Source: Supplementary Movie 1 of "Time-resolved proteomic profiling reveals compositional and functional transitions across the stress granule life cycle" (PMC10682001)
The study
The authors follow the protein make-up of stress granules, membrane-less bodies that arise in the cytoplasm of stressed cells, in cultured human U2OS cells. They also test whether non-muscle myosin II, an actin-associated motor, has a role in these granules.

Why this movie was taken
It compares cells with and without a myosin II inhibitor during osmotic stress (0.2 M NaCl). Left panel (+Blebb): cells pre-treated for 3 h with 100 µM (S)-4'-nitro-blebbistatin. Right panel (+DMSO): vehicle control. NaCl medium, still containing the drug or DMSO, was added immediately before imaging. Green is stably expressed EGFP-G3BP1, a stress granule marker that is diffuse in this line under normal growth conditions; blue is Hoechst 33342 (nuclei). Live spinning disk confocal imaging at 37 °C, one image every 2 min; the printed clock runs from 00:00 to 01:00 (h), so 60 min. The file has more video frames than time points, so images repeat. Scale bar 30 µm.

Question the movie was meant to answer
How does the EGFP-G3BP1 signal behave over an hour of osmotic stress, and does it differ between inhibitor-treated and control cells?

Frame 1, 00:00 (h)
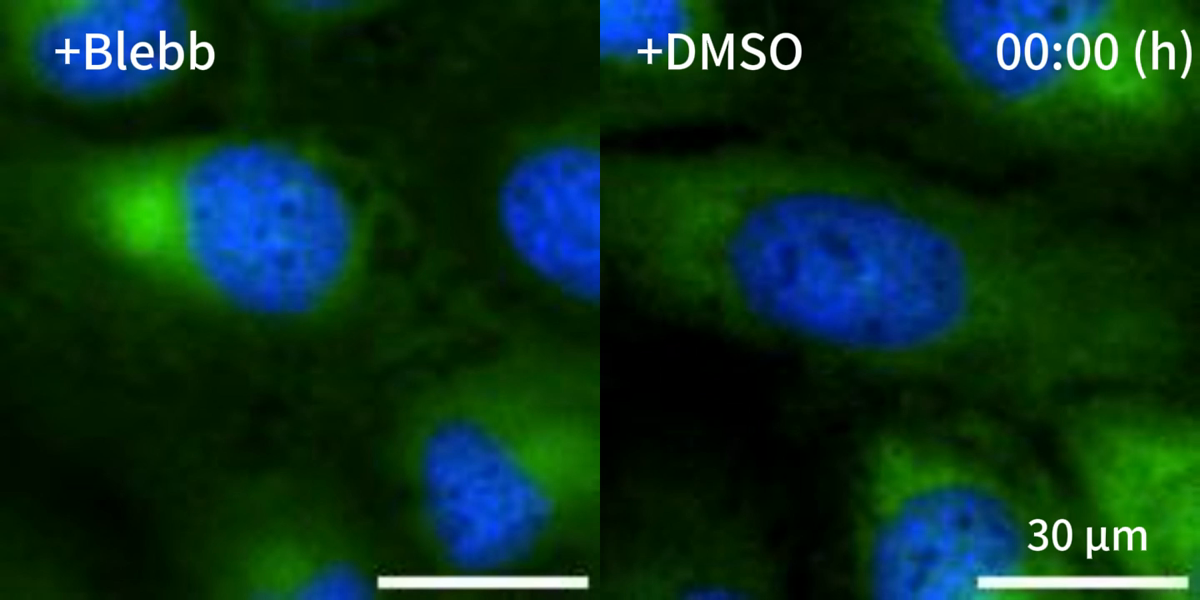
These U2OS cells have just met hyperosmotic medium and have not yet built visible stress granules. EGFP-G3BP1 is spread smoothly through the cytoplasm and largely kept out of the Hoechst-stained nuclei in both panels, with no distinct puncta. The smooth, bright pool beside one nucleus in a blebbistatin-treated cell is probably thicker cytoplasm rather than a granule, since it is several micrometres wide and fades gradually at its edges. Neighbouring cells differ in brightness, probably from both thickness and reporter level.

G3BP1 is an RNA-binding protein that dimerises. From other work, when stress stalls translation initiation, ribosomes run off their mRNAs and G3BP1 cross-links the exposed RNA into condensates. Osmotic stress may not need that route: it also draws water out of the cell and crowds its contents, and in U2OS cells sorbitol induces granules even without G3BP1/2 or eIF2α signalling [PMC8712688]. G3BP1 may therefore be partly a marker here, and sorbitol and salt could differ.

Myosin II assembles into bipolar filaments that pull on actin. Blebbistatin traps its heads in a state that binds actin weakly, so force falls [PMC6050972]. The comparison asks whether that activity affects how granules form, grow, move or persist. Both groups start with diffuse G3BP1, so three hours of inhibition has not itself produced visible granules here.

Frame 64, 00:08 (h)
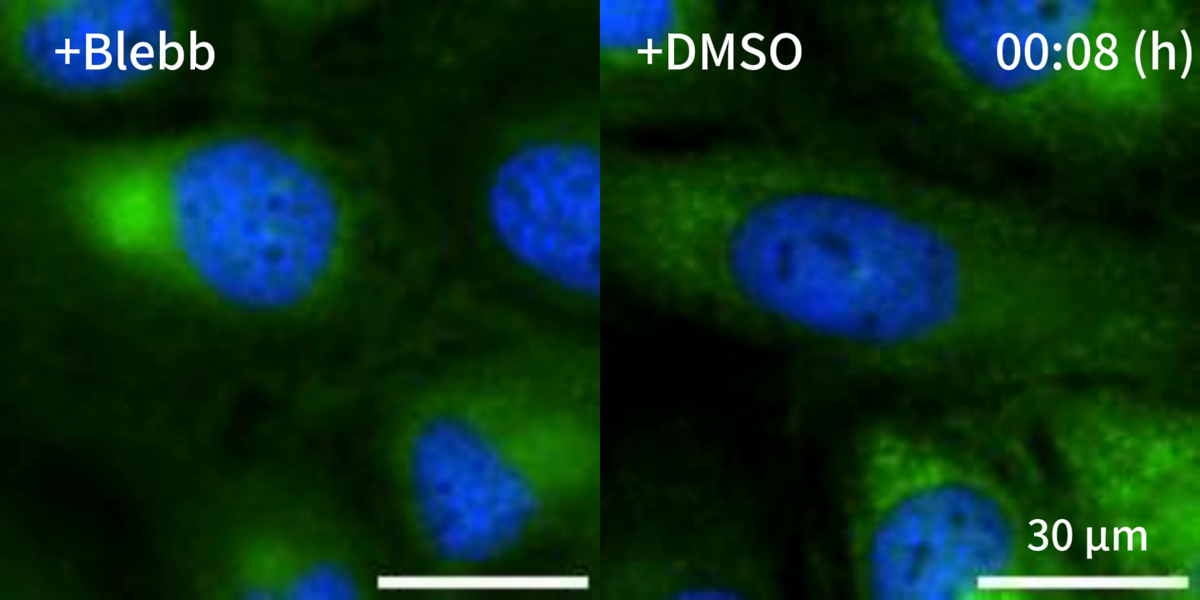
The control cells have begun to condense G3BP1: their cytoplasm, smooth at the start, turns finely speckled by about 6 min and more clearly so by 8 min. Tiny EGFP-G3BP1 foci appear around the nucleus of the elongated cell and, more strongly, in the brighter cells below it. They arise at many places at once, which suits local nucleation better than growth from one site. Water loss is already under way, as the elongated cell's nucleus has lost about 10% of its outlined area, and it probably crowds G3BP1 and RNA; translation is not reported here. Most of the reporter remains diffuse, so these look like early seeds.

The blebbistatin-treated cells also lose nuclear area, about 7% in the triangular nucleus and 2% in the central one, but their G3BP1 is still almost smooth, with only a hint of grain at the margin of the triangular cell. The bright pool beside the nucleus has not broken into foci, supporting its reading as thick cytoplasm. Hoechst edges are as sharp here as in control, so poor focus is not an obvious cause. This first lag could mean slower nucleation or foci still too faint to see.

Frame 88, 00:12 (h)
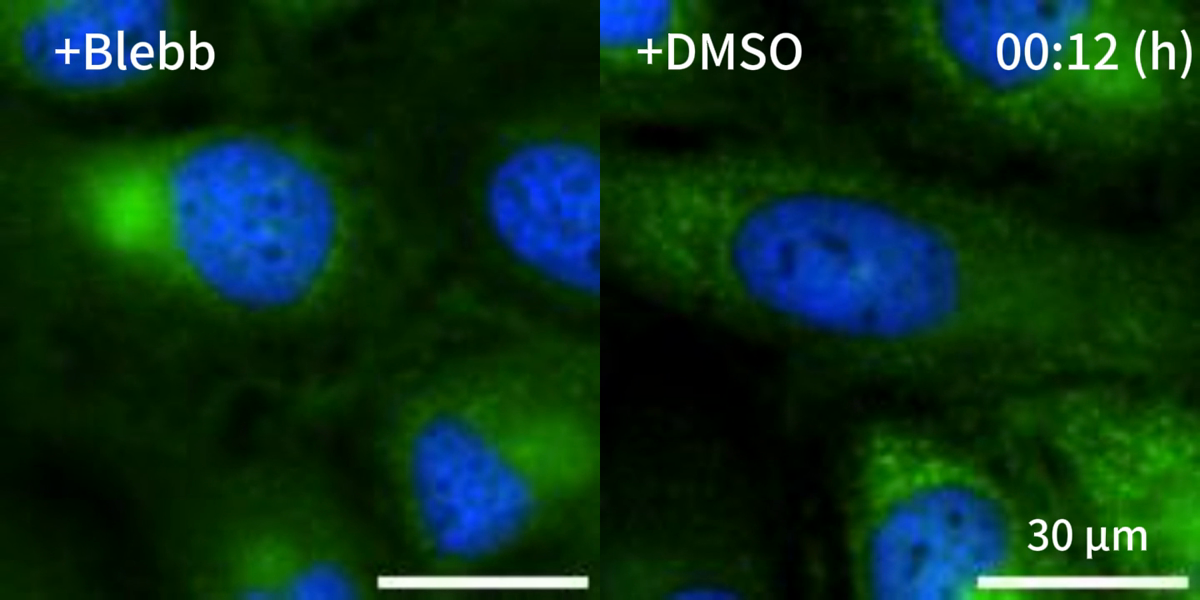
The control cells are moving from nucleation into growth: G3BP1 foci that were barely separable at 8 min are sharper, brighter and more numerous by 12 min. The brightest of them stay in nearly the same places from one time point to the next, so they gain contrast where they formed, probably by recruiting G3BP1 and RNA from the diffuse pool around them. Nothing here requires fusion.

The brighter control cells remain ahead, as expected if condensation depends on G3BP1 concentration, although foci are also easier to detect there. Within the elongated cell, one side of the nucleus is clearly speckled, while a hazy zone just across the nucleus stays smooth and a few foci dot the cytoplasm beyond it. Assembly may be uneven, or thick cytoplasm may hide small foci.

The blebbistatin-treated cells have now started too. Faint specks appear around the triangular nucleus by 10-12 min, and the thin rim of cytoplasm along the central nucleus becomes beaded, while the bright pools stay smooth. Condensation is therefore not blocked, and its start trails control by only a few minutes; what differs more is how weak the specks are.

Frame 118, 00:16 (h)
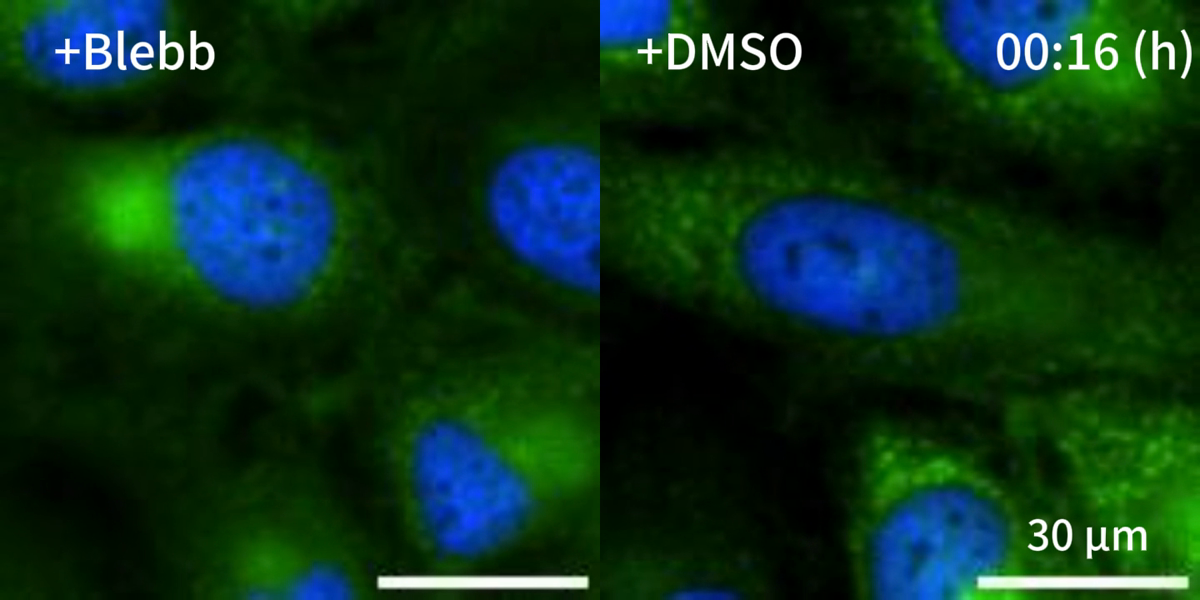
The control cells keep strengthening their condensates. Between 12 and 16 min the lower-right cell gains most, with more foci and higher contrast, while the elongated and bright lower cells gain a little. Individual foci brighten without becoming measurably wider, and their number does not fall. That pattern fits new nucleation and recruitment of G3BP1 and RNA better than merging, though foci this small are near the limit of what the image can size. A diffuse haze remains between them, so plenty of G3BP1 is probably still available.

The blebbistatin-treated cells follow the same course at lower contrast. Specks beside the triangular nucleus become a little more numerous, and those along the central nucleus, opposite the bright pool, persist at the same places. Because they recur in position, they are granules or granule precursors and not noise. Slow or weak assembly now explains the treated cells better than a complete block. The bright pool itself stays smooth.

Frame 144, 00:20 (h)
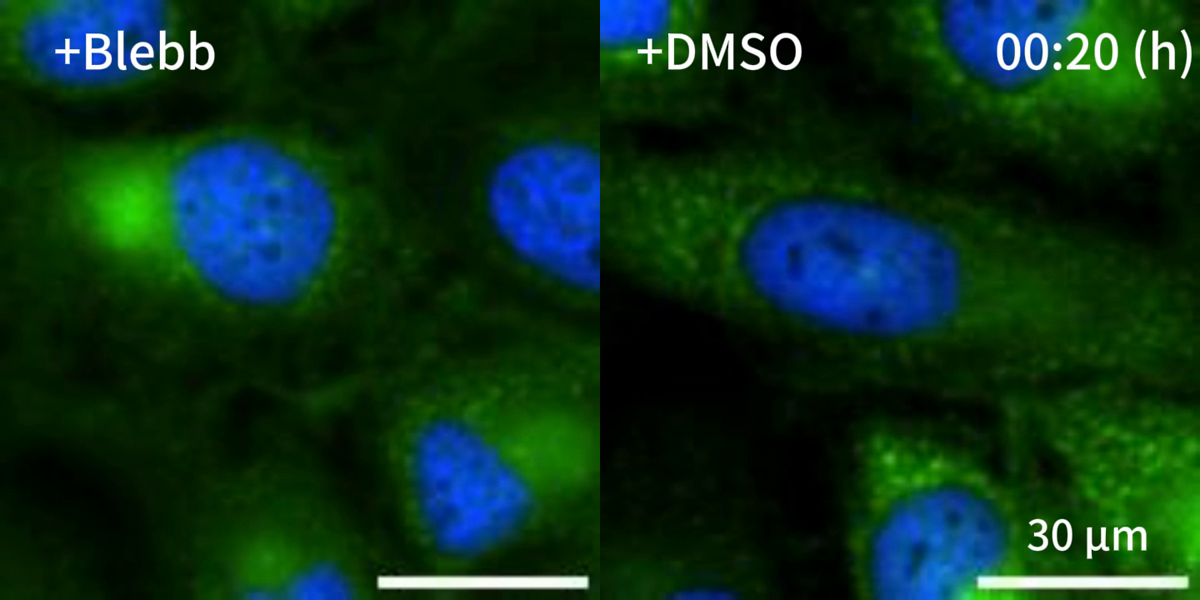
The control cells have slowed to gradual growth. Between 16 and 20 min, the G3BP1 foci in the two brighter lower cells become only slightly more distinct, with a few brighter points standing out from the haze, and the elongated cell hardly changes. Most of the visible conversion from smooth to speckled cytoplasm therefore came earlier. The foci have not merged into a few large granules, and the bright ones stay close to where they were, typically shifting by about 0.3 µm in 2 min. Condensates that barely travel seldom meet, so slow recruitment probably dominates over fusion now.

The blebbistatin-treated cells also strengthen slightly. The specks along the central nucleus and beside the triangular one keep their positions and gain a little contrast by 20 min, which confirms weak condensation. The bright pool remains smooth, and the gap from control is still wide.

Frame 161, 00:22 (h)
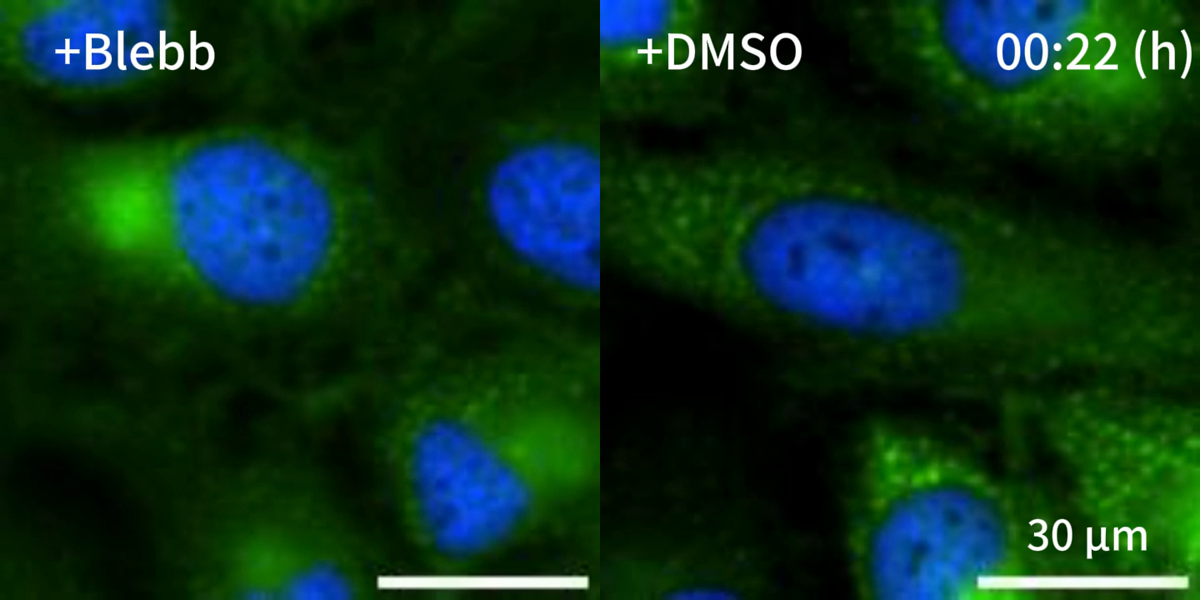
The control cells stay in slow growth, with most G3BP1 condensates holding their places. In the bright lower cell, the same main foci are present at 20 and 22 min; one beside the nucleus brightens and comes to lie about 2 µm from its neighbour, so the two now read as a brighter pair. Local movement, recruitment or a change in depth could each do this over one 2-min step. In the elongated cell, foci on the speckled side of the nucleus look slightly crisper, and the hazy zone across the nucleus remains smooth.

The blebbistatin-treated cells gain slightly, most visibly beside the triangular nucleus, where about nine specks are now distinct. Its thin cytoplasm is about as bright as that of the elongated control cell, so if the panels are displayed alike, a shortage of reporter does not easily explain why its specks are fainter. The thick perinuclear pools remain smooth, which may only mean that out-of-focus signal masks small foci there.

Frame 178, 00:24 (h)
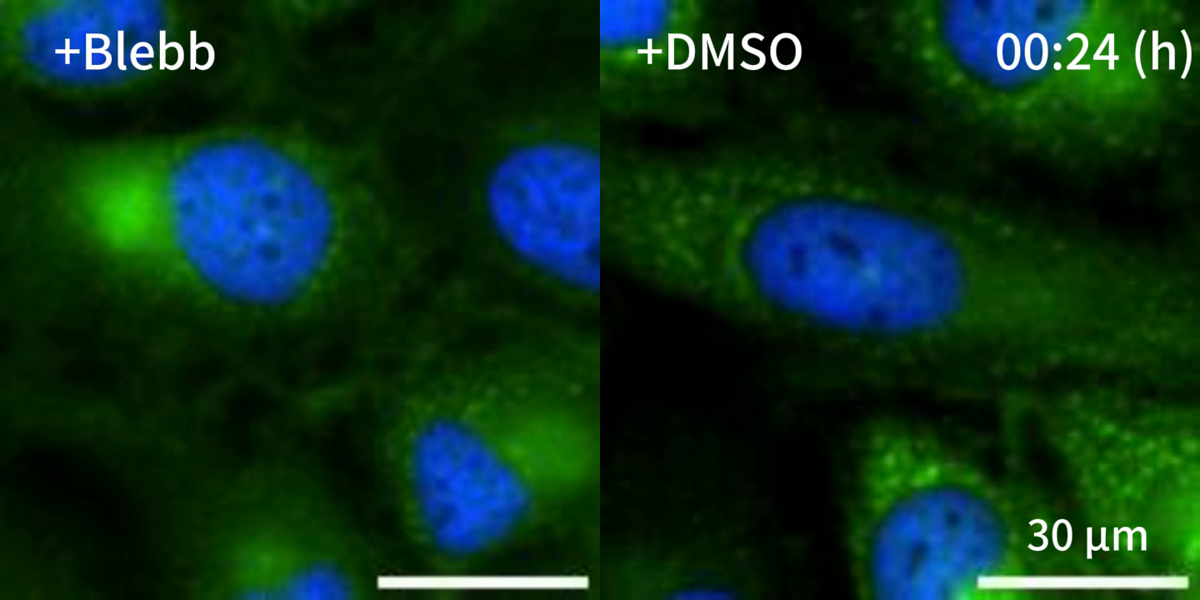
The control cells hold a population of small G3BP1 condensates with no clear growth over this 2-min step. In the bright lower cell, the pair beside the nucleus stays side by side, still the brightest feature, and the other main foci keep their places. The pair looks partly joined at 24 min, but two peaks can still be separated, so contact or overlap in depth is as likely as the start of fusion. In the elongated cell the foci are no crisper than at 22 min. Diffuse G3BP1 remains between them, so the reporter has not visibly run out. Growth may instead be limited by the supply of client RNA or by how rarely foci meet, but neither is measured here.

The blebbistatin-treated cells do not visibly change: specks near the central and triangular nuclei persist in place without strengthening, and the bright pool stays smooth. They are not catching up over this interval, which fits weak assembly better than a simple short delay.

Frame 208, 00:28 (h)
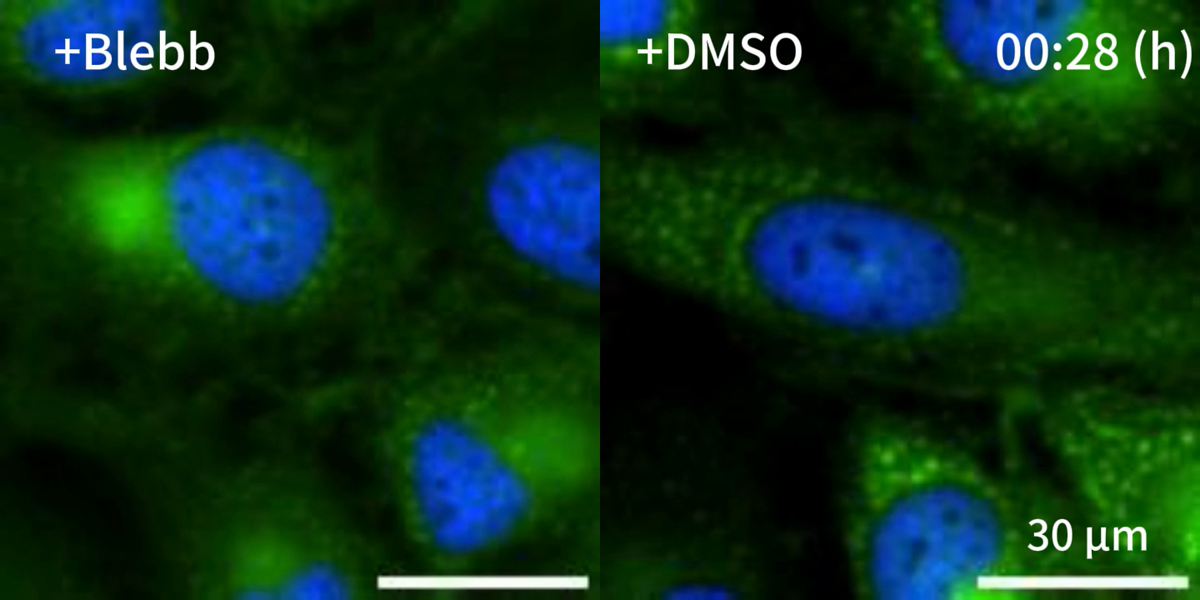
The control cells resume slow growth. In the bright lower cell, the pair beside the nucleus separates cleanly by 26-28 min into two foci of similar brightness, so the pair did not merge. In the elongated cell, more foci stand out on the speckled side. They brighten without becoming measurably wider and their number rises, which favours recruitment and continued nucleation over fusion or over large foci growing at the expense of small ones.

The neighbouring lower-right control cell changes differently: its margin shifts by 28 min and its round foci look smeared into short streaks. The cell probably moved or deformed, perhaps during the exposure, so the streaks need not mean that its condensates changed shape or dissolved.

In blebbistatin-treated cells, the specks beside the triangular nucleus are perhaps slightly clearer and those around the central one hold, but all remain tiny and faint. This favours weak, slow condensation over complete block.

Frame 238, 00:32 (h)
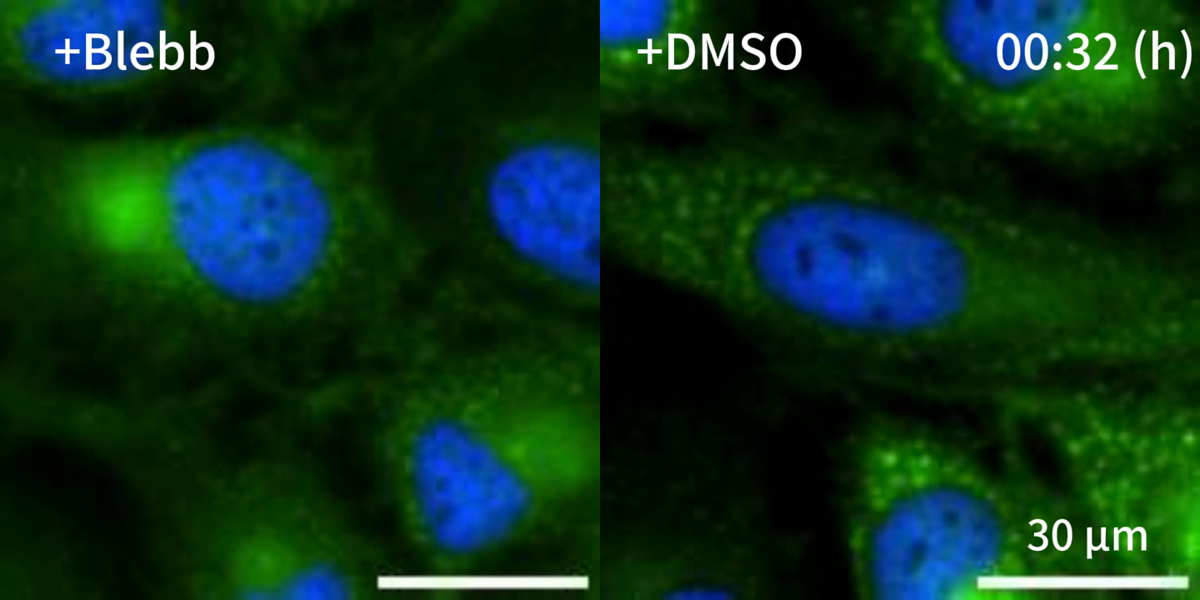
The control cells keep their small condensates largely in place, with little net growth since 28 min. In the bright lower cell, the focus at the nuclear edge peaks at 30 min and is dimmer at 32 min, while a focus farther from the nucleus brightens; both stay where they were. Material passing between them is possible, but small shifts in depth explain opposite brightness changes more simply. The lower-right cell's foci look round again from 30 min, supporting motion, not lasting deformation, as the source of the streaks. That cell's pattern still changes more between time points than its neighbours', so its condensates are probably being carried about as it changes shape. The thin process between the two lower cells persists, so their contact survives the shrinkage so far.

In blebbistatin-treated cells, specks remain around the central nucleus and are slightly easier to see beside the triangular one. They are still tiny and faint, which continues to favour weak condensation over complete block.

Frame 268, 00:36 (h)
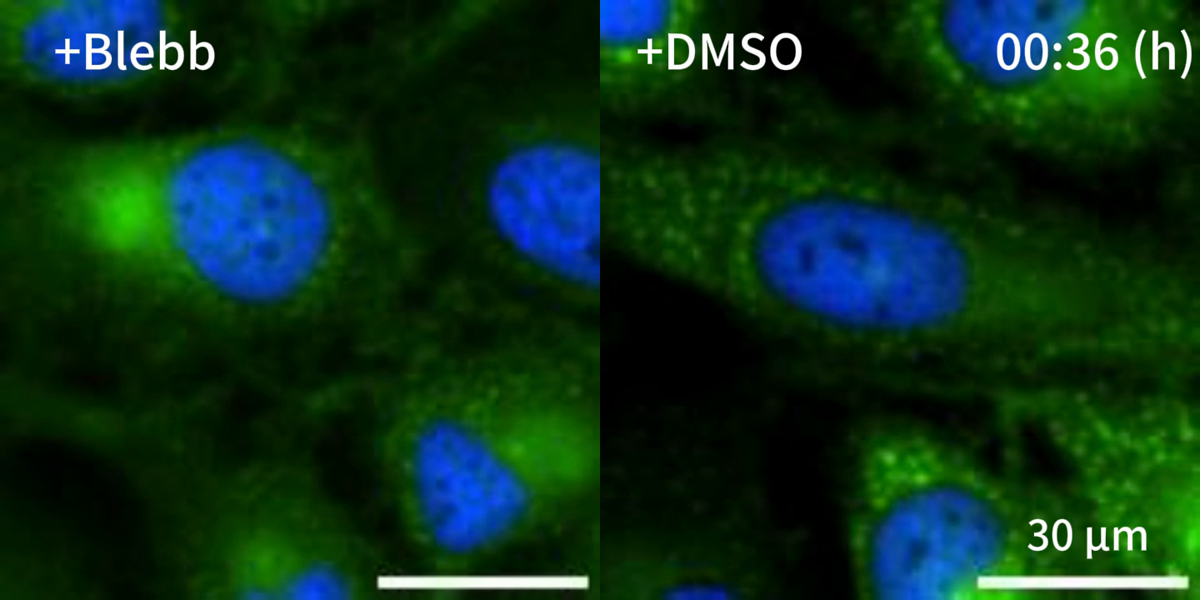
The control cells keep their G3BP1 condensates in a stable layout. In the bright lower cell, the nuclear-edge focus brightens again by 36 min while one of its neighbours dims, and both can be matched to foci seen at 32 min. In the elongated cell, foci on the speckled side become slightly more distinct, consistent with slow recruitment, while the zone just across the nucleus stays hazy.

The elongated cell has also been pulling in: the dark gap beside its tapering end has widened since the start, and its foci on that side have drifted together toward the nucleus. Once this shared drift is set aside, each focus wanders only about half a micrometre in 20 min. The condensates are therefore carried with the retreating cytoplasm more than they move through it, as expected for particles held in a crowded, shrunken cell.

The blebbistatin-treated cells retain faint specks around the central and triangular nuclei, without clear strengthening, and smooth perinuclear pools. More than half an hour into stress they have not caught up, making a short delay alone unlikely.

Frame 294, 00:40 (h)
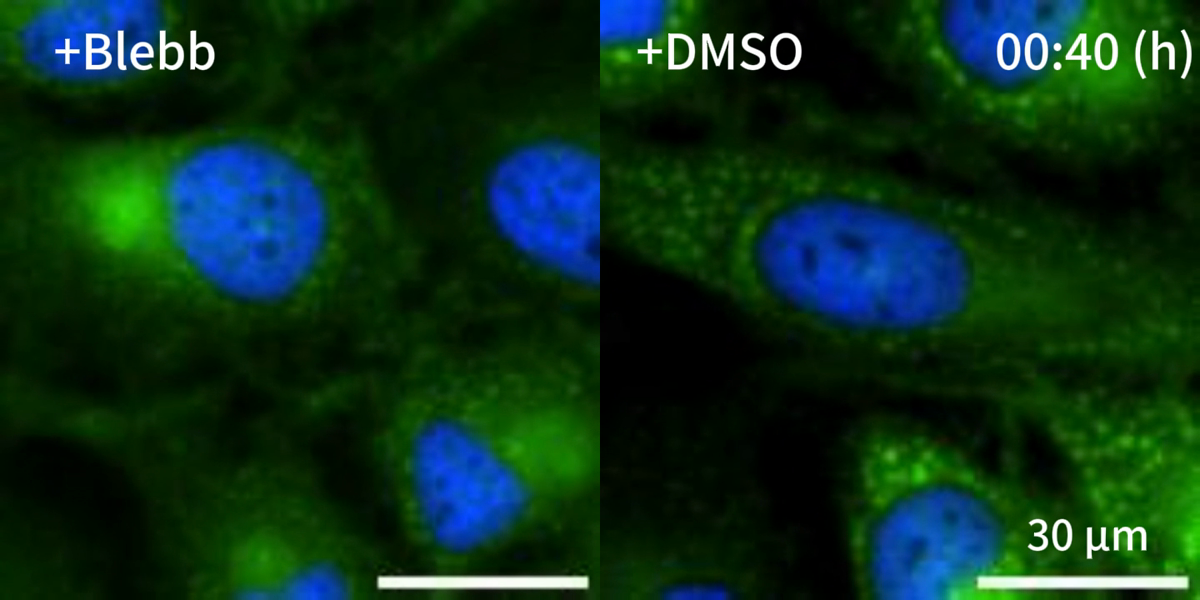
The control cells keep their small G3BP1 condensates in place with little lasting growth. In the bright lower cell, the nuclear-edge focus is at its brightest so far at 38 min and then returns to its earlier level by 40 min without moving, so this is probably a brief shift in depth, not stable enlargement.

In the elongated control cell, foci farther out beyond the hazy zone, including several near its lower edge, are easier to see. The hazy zone is probably thick cytoplasm whose out-of-focus G3BP1 signal masks small foci. The same masking could apply to the smooth perinuclear pools in blebbistatin-treated cells, so those pools are weak evidence against condensation.

The thinner cytoplasm is a fairer comparison, and there the central and triangular treated cells show only small, faint specks, no clearer at 40 min than at 36. A third treated cell, beside the triangular one, is now turning faintly grainy around its own bright pool. Condensation is thus present in several treated cells but weak, and its timing varies between them.

